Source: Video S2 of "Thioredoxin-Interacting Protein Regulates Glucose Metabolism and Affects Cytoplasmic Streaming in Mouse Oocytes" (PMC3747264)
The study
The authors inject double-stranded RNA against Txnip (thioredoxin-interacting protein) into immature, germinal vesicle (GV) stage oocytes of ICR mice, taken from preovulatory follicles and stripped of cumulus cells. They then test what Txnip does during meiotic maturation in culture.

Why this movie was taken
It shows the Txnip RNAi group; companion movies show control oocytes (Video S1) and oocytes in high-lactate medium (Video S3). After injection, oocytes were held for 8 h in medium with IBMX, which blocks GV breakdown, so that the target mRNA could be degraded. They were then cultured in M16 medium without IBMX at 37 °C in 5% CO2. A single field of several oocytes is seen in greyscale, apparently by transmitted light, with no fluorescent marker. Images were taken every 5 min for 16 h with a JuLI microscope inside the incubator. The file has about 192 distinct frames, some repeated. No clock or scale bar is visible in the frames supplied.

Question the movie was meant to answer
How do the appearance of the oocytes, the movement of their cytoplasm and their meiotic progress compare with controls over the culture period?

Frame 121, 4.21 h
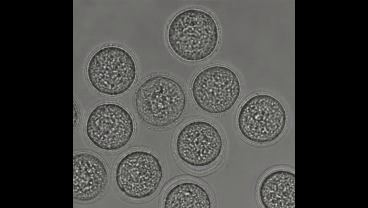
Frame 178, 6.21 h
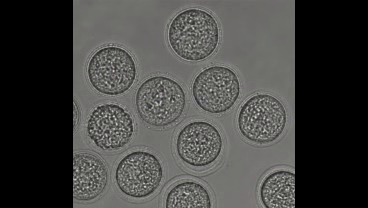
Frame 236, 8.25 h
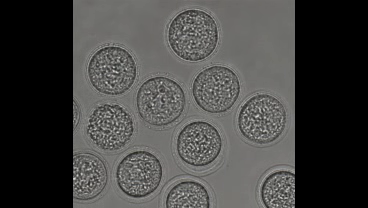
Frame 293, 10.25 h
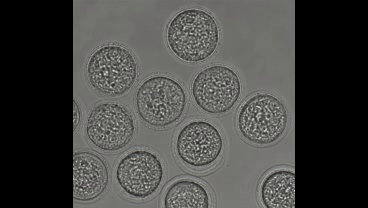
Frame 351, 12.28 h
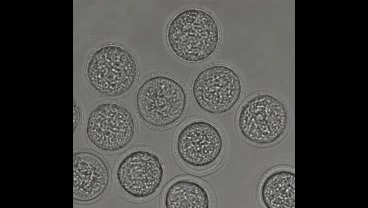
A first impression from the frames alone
One oocyte shrinks, wrinkles over its whole surface, then swells back and becomes smooth within about 9 h. The frames show the cell narrowing inside its zona from about 2.5 h while still smooth. Scalloping starts on one side at about 5.2 h, covers the whole margin by 6.2 h, and has smoothed by about 11.3 h as the width returns. Shrinkage before wrinkling fits water loss with excess membrane folding over a smaller volume (inference). Reversal without lysis is unusual for simple degeneration. It may be a volume-control failure that recovered, for example in ion or osmolyte transport or in attachment of the membrane to the zona or cortex. Leaky reswelling of a dying cell is still possible. Neighbours in the same medium kept their size, so bulk osmolarity drift is unlikely.

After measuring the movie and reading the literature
One egg shrinks, crumples, then refills rim-first
In one movie, 1 of 8 measurable Txnip-knockdown mouse oocytes lost about a quarter of its estimated volume over some five hours, became scalloped all round and regained its starting width, with its outline swelling back hours before its granular interior; whether it recovered or was dying is untested.

What cannot be decided comes first: this greyscale movie has no viability dye, membrane marker or z-stack, and there is no control-dsRNA movie. The event is one strong case among eight measured oocytes.

The first reader was right about what happened. The middle-left oocyte held its radius until somewhere between 2.3 and 3.0 h, shrank by 9.0% by 7.3 h (about 25% in volume if spherical), and ended at its starting radius. Its zona did not shrink where it could be measured. Scalloping came second: roughness doubled at 4.9 h, with roughly 13% of the volume gone, and lagged the radius by about an hour. That supports water loss before wrinkling.

The interior gives a check that does not use the edge. One granule pattern stays recognisable and fits its 2.1 h state at scale 0.95 at 4.9 h and 0.89 at 7.0 h, while the three neighbours followed stay near 1.00-1.04 where they match well. Focus change is therefore a poor explanation.

The return is not the shrinkage in reverse. At 9.1 h the outline was at 0.96 while the core was at 0.87; at 11.2 h, with the outline smooth again, 0.99 against 0.91. A second edge estimate agrees. How far the core finally recovered is uncertain: 0.94 to 0.98, depending on the reference. Fine scallops gave way to broad thin arcs with notches, so the rim seems to refill first; merging lobes or a lifted membrane are inferences.

Is this recovery? The pixels cannot say. The cell was granular from the start, made no polar body, and was almost motionless until 14 h, which favours an impaired cell that leaks and refills. But several neighbours were as still and as faint-edged, so these signs are not specific. The granule pattern also survived, contrast partly returned, and motion rose at the end.

The claim that neighbours kept their size needs softening. Two of seven dipped by 2-3% and regrew, one with mild late scalloping, and most ended slightly larger. A weak common cause is possible; bulk osmolarity alone does not explain a single 9% outlier. Neither of the two other movies shows a reversible event by eye, though edges there could not be traced reliably; one lactate oocyte contracts and stays so.

The paper's text mentions only granules and slow streaming, and Fig. 3B shows the cell after smoothing. The nearest opened paper, PMC7723978, reviews apoptotic shrinkage and necrotic swelling in other cells. All ten literature searches gave no listed title or opening describing such a cycle in an oocyte. What is left as new is one oocyte whose outline re-expanded before its interior.

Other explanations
1. FOCUS OR Z DRIFT ONLY. For: settling in the first 0.5 h; 2D images. Against: other cells keep scale and the interior shrinks 11-13% with the edge. 3%.
2. BULK OSMOLARITY DRIFT. For: most measured oocytes end slightly larger and two dip by 2-3%. Against: one 9% outlier, dips at different times. 5% as sole cause.
3. REGULATED RECOVERY OF A LIVING CELL. For: radius returns to 1.000, pattern retained, late motion. Against: rim and core out of step, core end state uncertain, no meiotic progress; no dye. 20%.
4. APOPTOTIC SHRINKAGE, THEN SECONDARY SWELLING (a subset of the favoured reading). For: order, contrast loss. Against: no fragmentation; no marker. About 30%.
5. ACTIVE CORTICAL CONTRACTION. For: uniform compression. Against: little visible motion; no actin or myosin image. 10%.
6. TXNIP-SPECIFIC EFFECT. 1 strong case of 8, no dsRNA control movie: cannot tell.
These overlap and do not sum to 100%.

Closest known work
NEAREST OPENED: PMC7723978 (passages), a review of apoptotic volume decrease with an early 20-40% loss, and of necrotic swelling. Same: slow loss of similar size without an outside osmotic change. Different: other cell types; not both in one oocyte in the passages read. Left as new: one oocyte doing both, with the outline re-expanding before the granular interior.
PMC5429605 (passages): mouse oocytes do not control their own volume until zona attachment is released and GLYT1 activates. Same cell and stage; no such cycle in the passages read.
PMC10604916 (passages): GLYT1 loss and hypertonic stress in mouse embryos; volume control, not a single-cell cycle.
PMC8662918 (word search only, no match): time-lapse of human oocytes.
ABSTRACTS ONLY: PMC5655817 and PMC10329692, recovery after shrinkage and blebbing in other cells; PMC8649806, poroelastic volume change after osmotic shock.

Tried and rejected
The local-contrast mask meant as an independent area stayed at 27.3-28.0 px because it filled the zona region; it shows no 9% shrinkage and was discarded as a failed measure. Roughness in Videos S1 and S3 was discarded: the trace sat on wrong contours or polar bodies. Upper-left tracing after about 9 h was unstable and redone stiffer. Late roughness of the right oocyte is noisy. The first texture-matching run gave no output and was replaced by checks. Scale matches below about 0.5 were not used. At frame 430 the target against the 7 h reference gave 1.10 (core) and 0.84 (annulus, match 0.29), inconsistent and unused. Zona values of 31.0 px are the search limit.

